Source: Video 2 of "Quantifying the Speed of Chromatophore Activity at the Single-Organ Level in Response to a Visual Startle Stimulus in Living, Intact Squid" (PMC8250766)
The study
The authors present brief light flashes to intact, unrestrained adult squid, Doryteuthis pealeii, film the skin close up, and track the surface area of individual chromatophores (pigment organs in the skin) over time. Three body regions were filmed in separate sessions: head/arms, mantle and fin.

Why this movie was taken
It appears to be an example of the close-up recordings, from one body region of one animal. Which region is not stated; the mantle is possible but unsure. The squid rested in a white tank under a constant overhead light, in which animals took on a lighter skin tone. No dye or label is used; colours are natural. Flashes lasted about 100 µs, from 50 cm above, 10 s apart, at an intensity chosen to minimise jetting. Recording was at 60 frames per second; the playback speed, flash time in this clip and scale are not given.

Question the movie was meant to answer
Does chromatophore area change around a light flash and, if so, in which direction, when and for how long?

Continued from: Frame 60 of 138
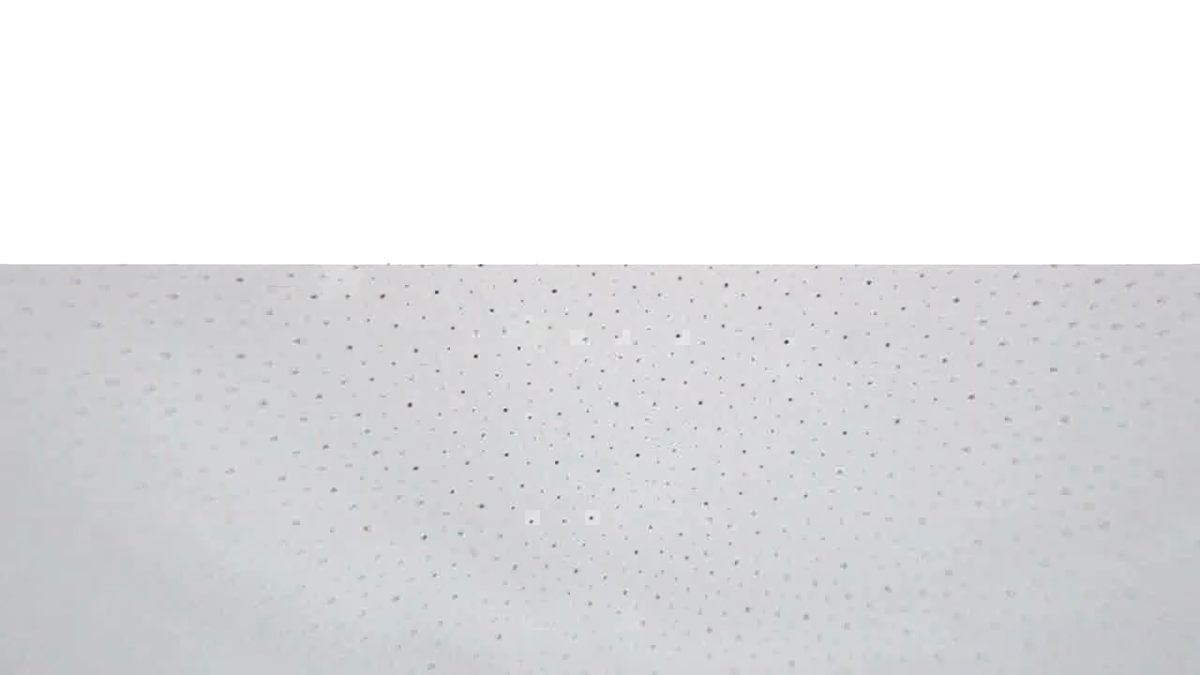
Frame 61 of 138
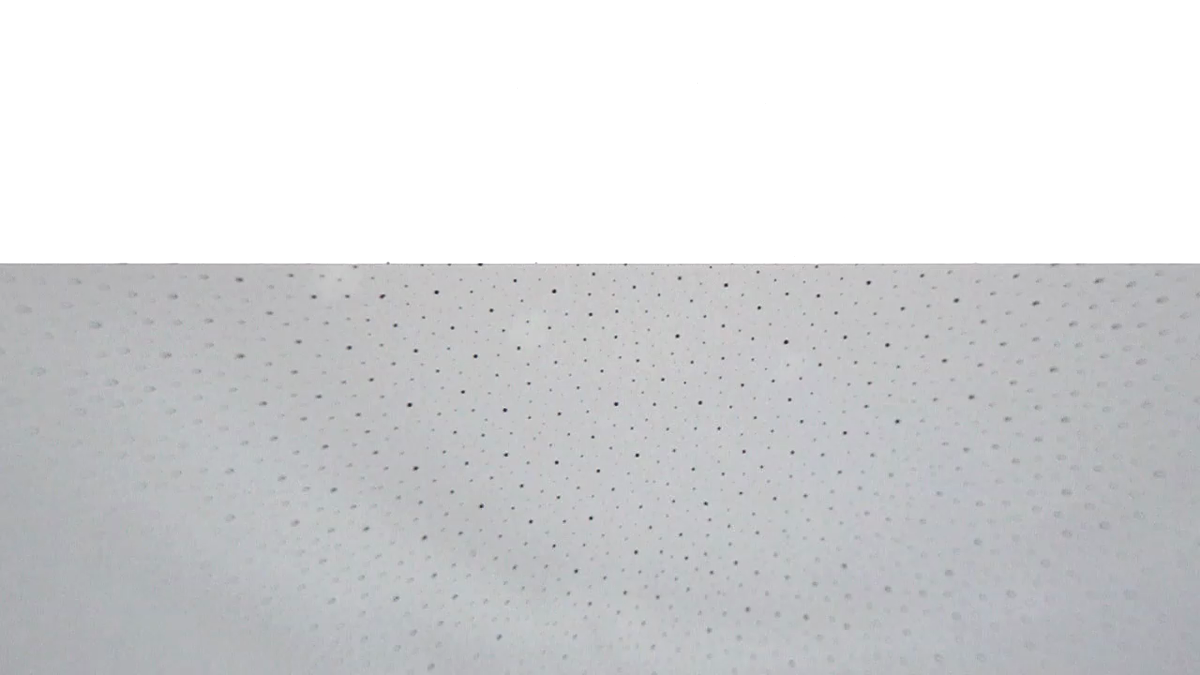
The chromatophores are still retracted, and this frame shows it more reliably than the last. In the recovered skin, small faint organs that were blurred now have clear margins, and both they and the large dark sacs remain compact dots in the same places. The skin looks darker overall, but the bare skin between organs darkens along with them and no sac spreads into a disc, so this is exposure returning to normal rather than pigment expansion. The sharper dots likewise don't show recoil, because the earlier outlines were degraded.

The skin beyond the edge is still saturated, so its sacs can't be followed. Since this is probably the same camera frame as before, now fully faded in, it adds little or no response time. The sacs are probably still within about 17 ms of the pulse, with the radial muscles slack and any signal still upstream. This clear view can serve as a near-zero-delay reference for judging later changes in area.

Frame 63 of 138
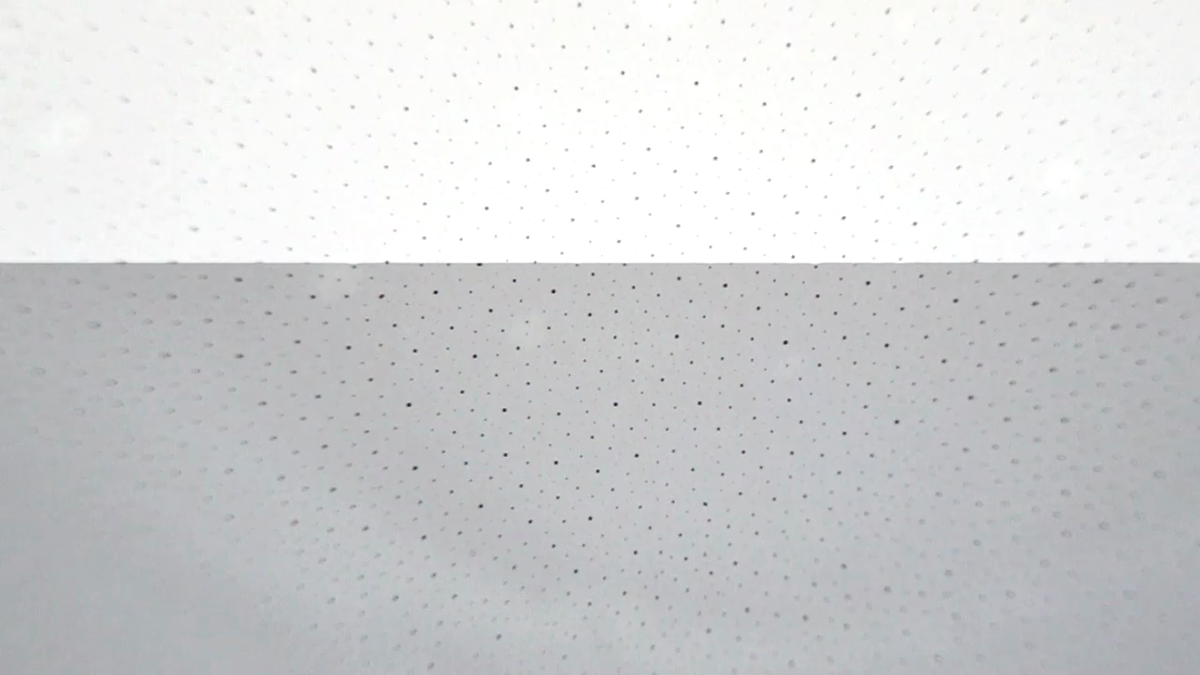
The chromatophores are still retracted, now on both sides of the edge. In the strip that had been saturated, large and small organs reappear as compact dots across the skin, and none has become a broad disc. Their paleness reflects the saturated image still fading out rather than recoil, so small changes in area can't be judged there. In the already recovered skin, the same sacs keep their size, position and neighbours, with no twitch in any local group, so the radial muscles are probably still slack.

The two areas whitened and recovered in turn, each step taking four file frames. If each step is one 60-per-second camera frame, playback is slowed about four-fold, and the file is now fading into the next exposure, some 17–33 ms after the pulse. The whole quiet baseline would then span only about 0.2 s. The signal is probably still in phototransduction, brain relays or motor nerves; the frames can't say which.

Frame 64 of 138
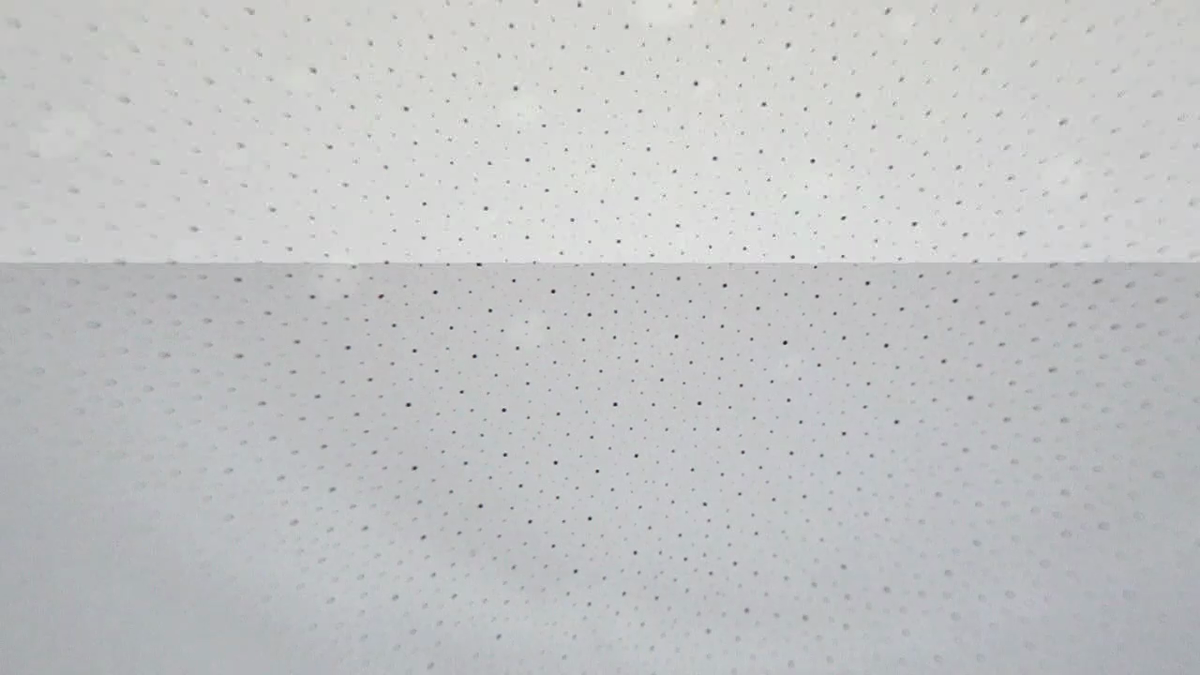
The chromatophores are still retracted, and nearly the whole array can now be followed again. In the strip that was saturated a moment ago, the large dark organs and the fainter ones between them regain contrast exactly where their pale traces lay, still as compact dots. Bare skin and sacs darken together there, so this is exposure recovering rather than pigment spreading. Across the edge, where exposure had already recovered, the same sacs keep their size and spacing.

The strip remains slightly brighter and some sac margins are still rough, so a small area change there could be missed. Even so, no group of organs on either side has expanded, which suggests that the radial muscles have not yet been recruited. If the slowed-playback estimate is right, the pulse is still only a few tens of milliseconds past, and any command could be in the retina, brain relays or motor nerves.

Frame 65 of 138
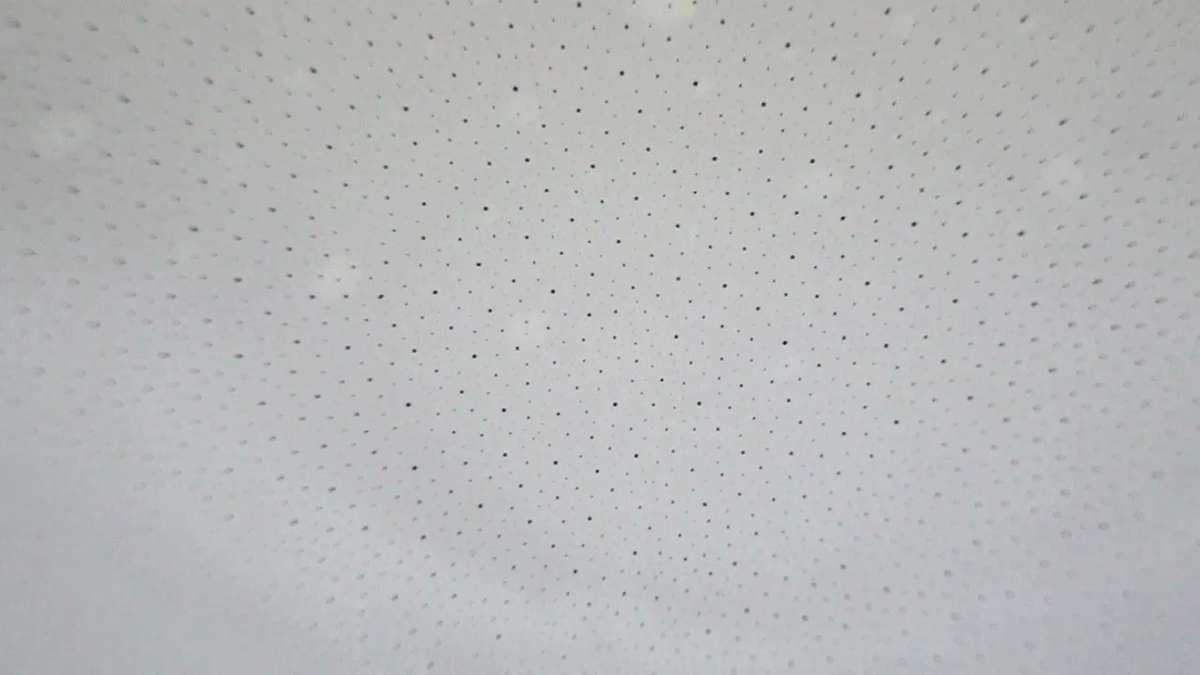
The chromatophores are all still retracted, and for the first time since the flash the whole array can be judged under even exposure. The edge is gone, and the skin on both sides of it now looks alike: large dark organs and small faint ones sit as compact dots, in the same places and with the same neighbours. In the strip that was bright, the sacs look darker and cleaner, but the bare skin between them darkened too, so their margins have recovered from overexposure and the pigment has not spread.

The flash has therefore produced no visible expansion by this exposure, probably about 17–33 ms after the pulse if the slowed-playback estimate holds. The radial muscles are probably still slack, since phototransduction, central relays, nerve conduction and muscle activation must all fit into the delay. A direct effect on the muscles that acts almost instantly looks unlikely, though very small area changes would be missed. From here, enlarging sacs can be read as muscle contraction with much less doubt about exposure.

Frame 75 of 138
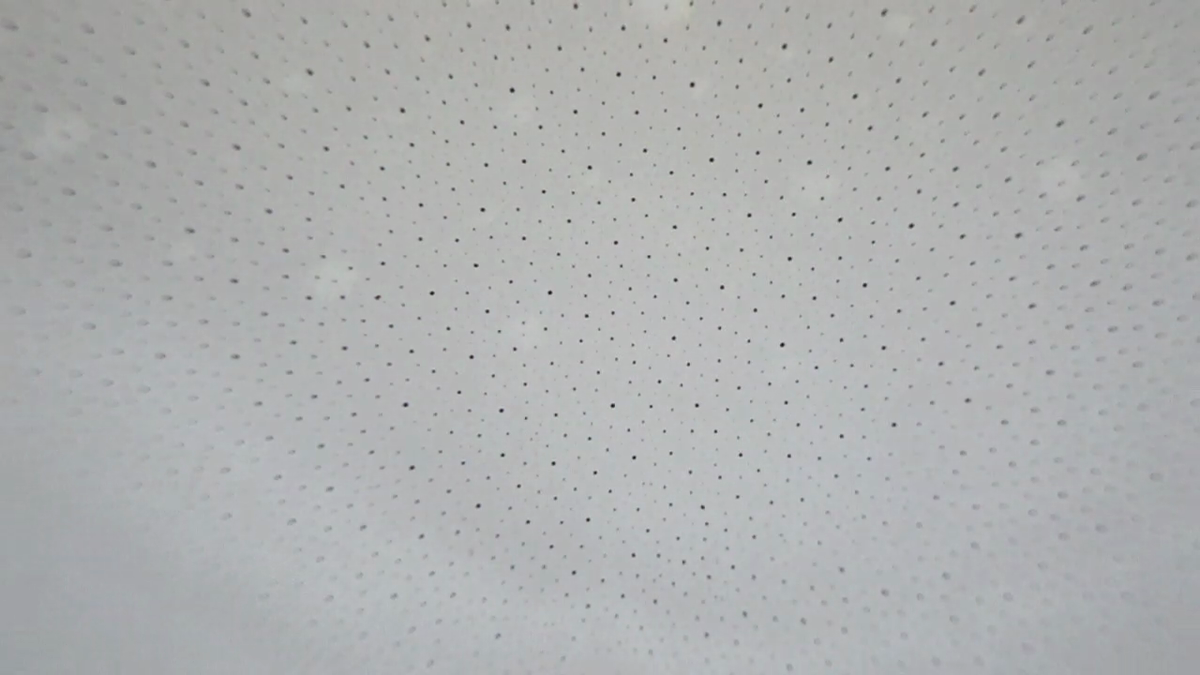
The chromatophores are still retracted. The large dark organs and the faint ones between them stay compact, and no group has opened into discs, so any pull from the radial muscles is still too weak to see. The sacs stand out slightly more by the end, but the bare skin between them dims gradually too, which fits the camera's exposure settling after the flash better than pigment spreading. The array slides a little as a unit with its spacing almost unchanged, so this is slow body or water movement, with no sign of a jetting jerk.

If playback is slowed four- to five-fold, this interval adds about 35–40 ms, placing the skin very roughly 50–75 ms past the pulse. That is probably long enough for the signal to have left the photoreceptors, and it may be in brain relays, motor nerves or the early steps of muscle activation. A delayed response and no response still look the same here.

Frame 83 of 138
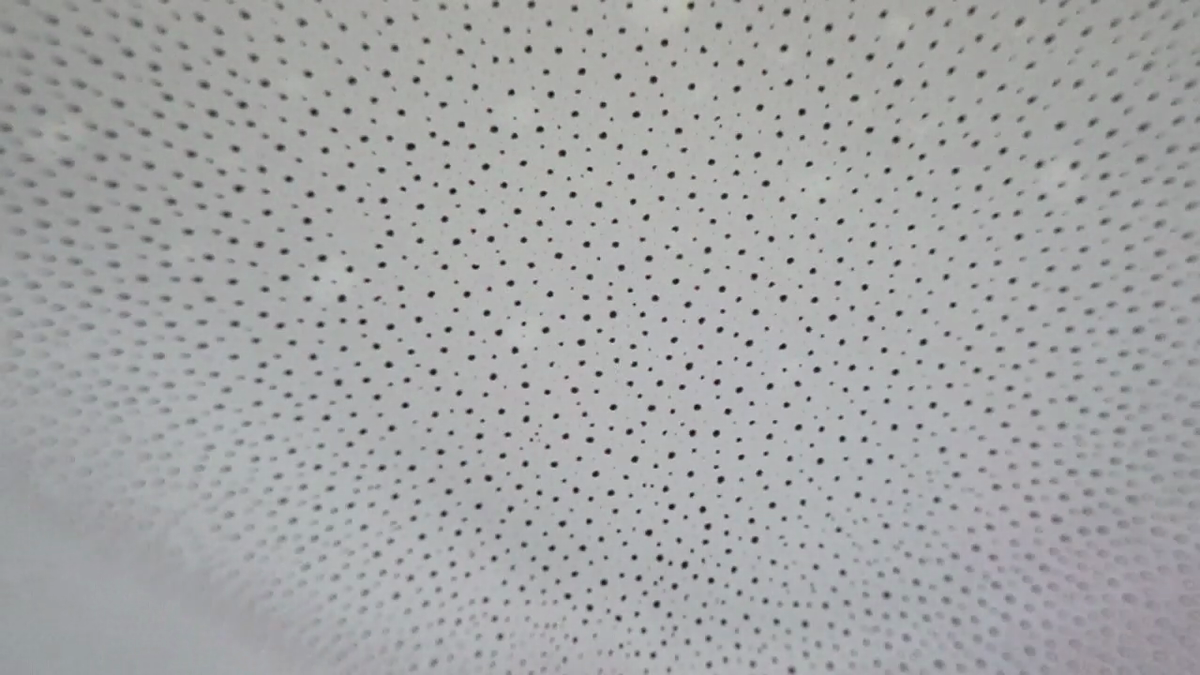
The chromatophores are now expanding together, the first clear response to the flash. Enlargement starts faintly, then becomes unmistakable across the whole visible skin, while bare skin brightens or darkens little, so exposure cannot explain it. By the end a typical tracked sac in the sharp skin has made about 40% of the expansion then under way. Each sac spreads in place, and most of them start within about three file frames of one another with no gradient across the patch, which fits near-synchronous motor nerve firing that makes the radial muscles pull. A reflex through the eyes and chromatophore lobes is the likely source, though the frames cannot exclude a contribution from skin opsins.

The response is uneven in size more than in timing. The darkest resting organs more than double their pigment shadow, but many moderately dark ones grow more and draw level with them or pass them. The faintest gain least, and some tiny ones barely change. Resting size is therefore only a partial guide to how far a sac opens; motor recruitment, maturity or pigment class may set the rest.

If playback is slowed four- to five-fold, visible onset comes roughly 60–90 ms after the pulse. Expansion is still under way, so its peak is unknown.

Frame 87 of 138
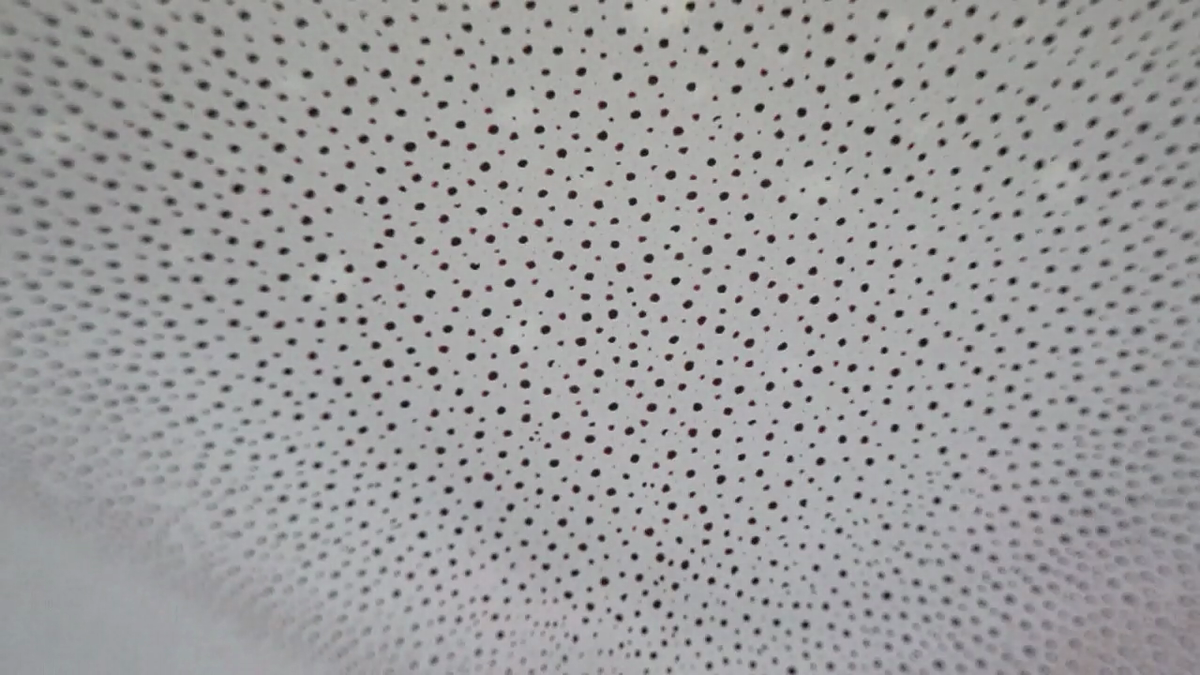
The chromatophores keep expanding under strong radial muscle pull, and the response has not visibly peaked. Across the visible skin, most sacs grow into wider, denser discs while their centres and spacing hold nearly still, so the muscles are spreading pigment within each organ and the skin is not being stretched. Even the blurred organs toward the edges darken together, again without a travelling wave, as expected if motor nerves serving the whole patch fired nearly together.

The darkest resting sacs keep enlarging in step with the rest, now to more than four times their resting pigment shadow, so a common motor command probably drives sacs of all resting sizes. Many other sacs now show a reddish tint, either because a red pigment class is opening or because stretching thins the pigment layer. Some tiny sacs still stay as points, perhaps unrecruited.

If the playback estimate holds, this interval is only about 15–20 ms, roughly one camera exposure, so its smooth growth may be partly frame blending. The skin is now roughly 90–125 ms past the pulse, with no sign of a jetting jerk.

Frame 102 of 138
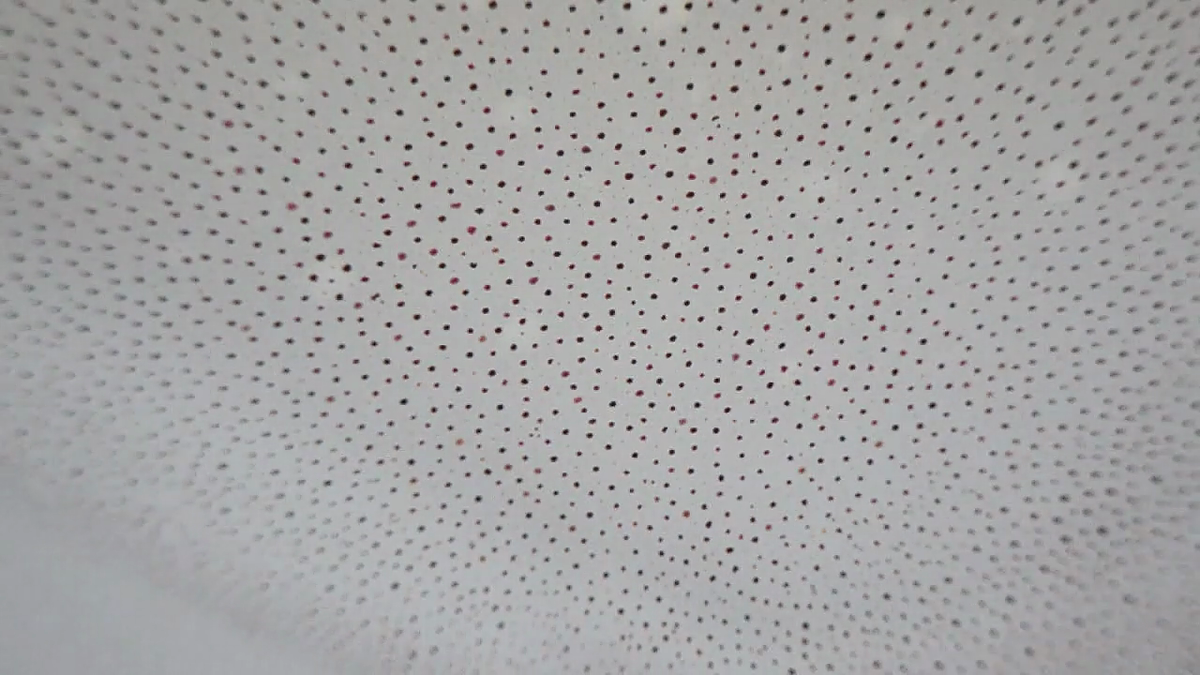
The chromatophores reach peak expansion and then retract, so the flash has evoked a brief twitch. Sacs widen a little further early in the interval and hold near their largest through about frames 90–94. They then shrink together across the patch, while bare skin changes far less; by the end a typical sac has lost somewhat over half of its expansion but is still clearly larger than at rest. The motor burst has probably ended, letting the radial muscles relax and the stretched elastic sacs recoil. The shrinkage is quick but slower than the expansion, at roughly three quarters of its speed where both are steepest. Active pull outpacing passive recoil would produce this; in another squid, small spontaneous expansions are likewise faster than the retractions that follow (PMC3069962).

Retraction is uneven: dark sacs give up their spread first, while many red and a few orange ones stay conspicuous. Because the tint persists as sacs shrink, pigment classes explain it better than thinning by stretch, my other suggestion. Red sacs matched to dark ones for resting and peak size also fall to half about four file frames later, so larger residual spread alone does not explain it; later relaxation or longer motor drive is more likely.

If the playback estimate holds, the peak came roughly 110–170 ms after the pulse, and retraction was about half done by 150–205 ms.

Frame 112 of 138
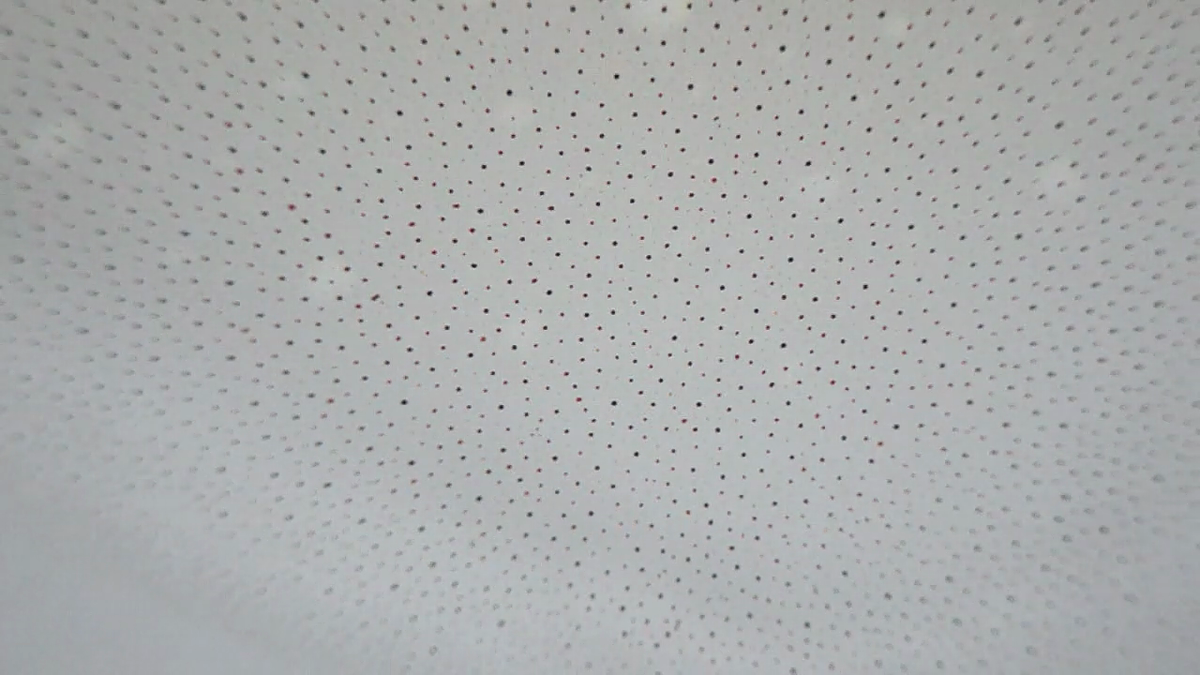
The chromatophores lose much of their remaining spread, as elastic recoil brings the skin back toward its pale resting pattern. Sacs keep shrinking in place across the whole patch, fast early in the interval and more slowly later: a typical organ goes from just under half of its expansion to about an eighth. That slowing is expected as radial muscle tension runs out and the sacs near their unstretched size. The bare skin brightens slightly, probably exposure, which may help thin the blurred outer sacs, but it cannot explain the sharp ones shrinking to small dots.

The red organs, still conspicuous in the last note, now shrink markedly, and many smaller sacs nearly vanish, leaving the darker organs prominent again. Red sacs still keep about twice the fraction of their own peak that similar-sized dark ones do, so their later relaxation continues and is not yet finished.

If the playback estimate holds, the skin is now roughly 180–245 ms past the pulse. No second expansion appears, so one brief motor burst suffices. The sacs remain more than twice their resting pigment shadow on average, so recoil is incomplete and none of this is yet shrinkage below the starting size.

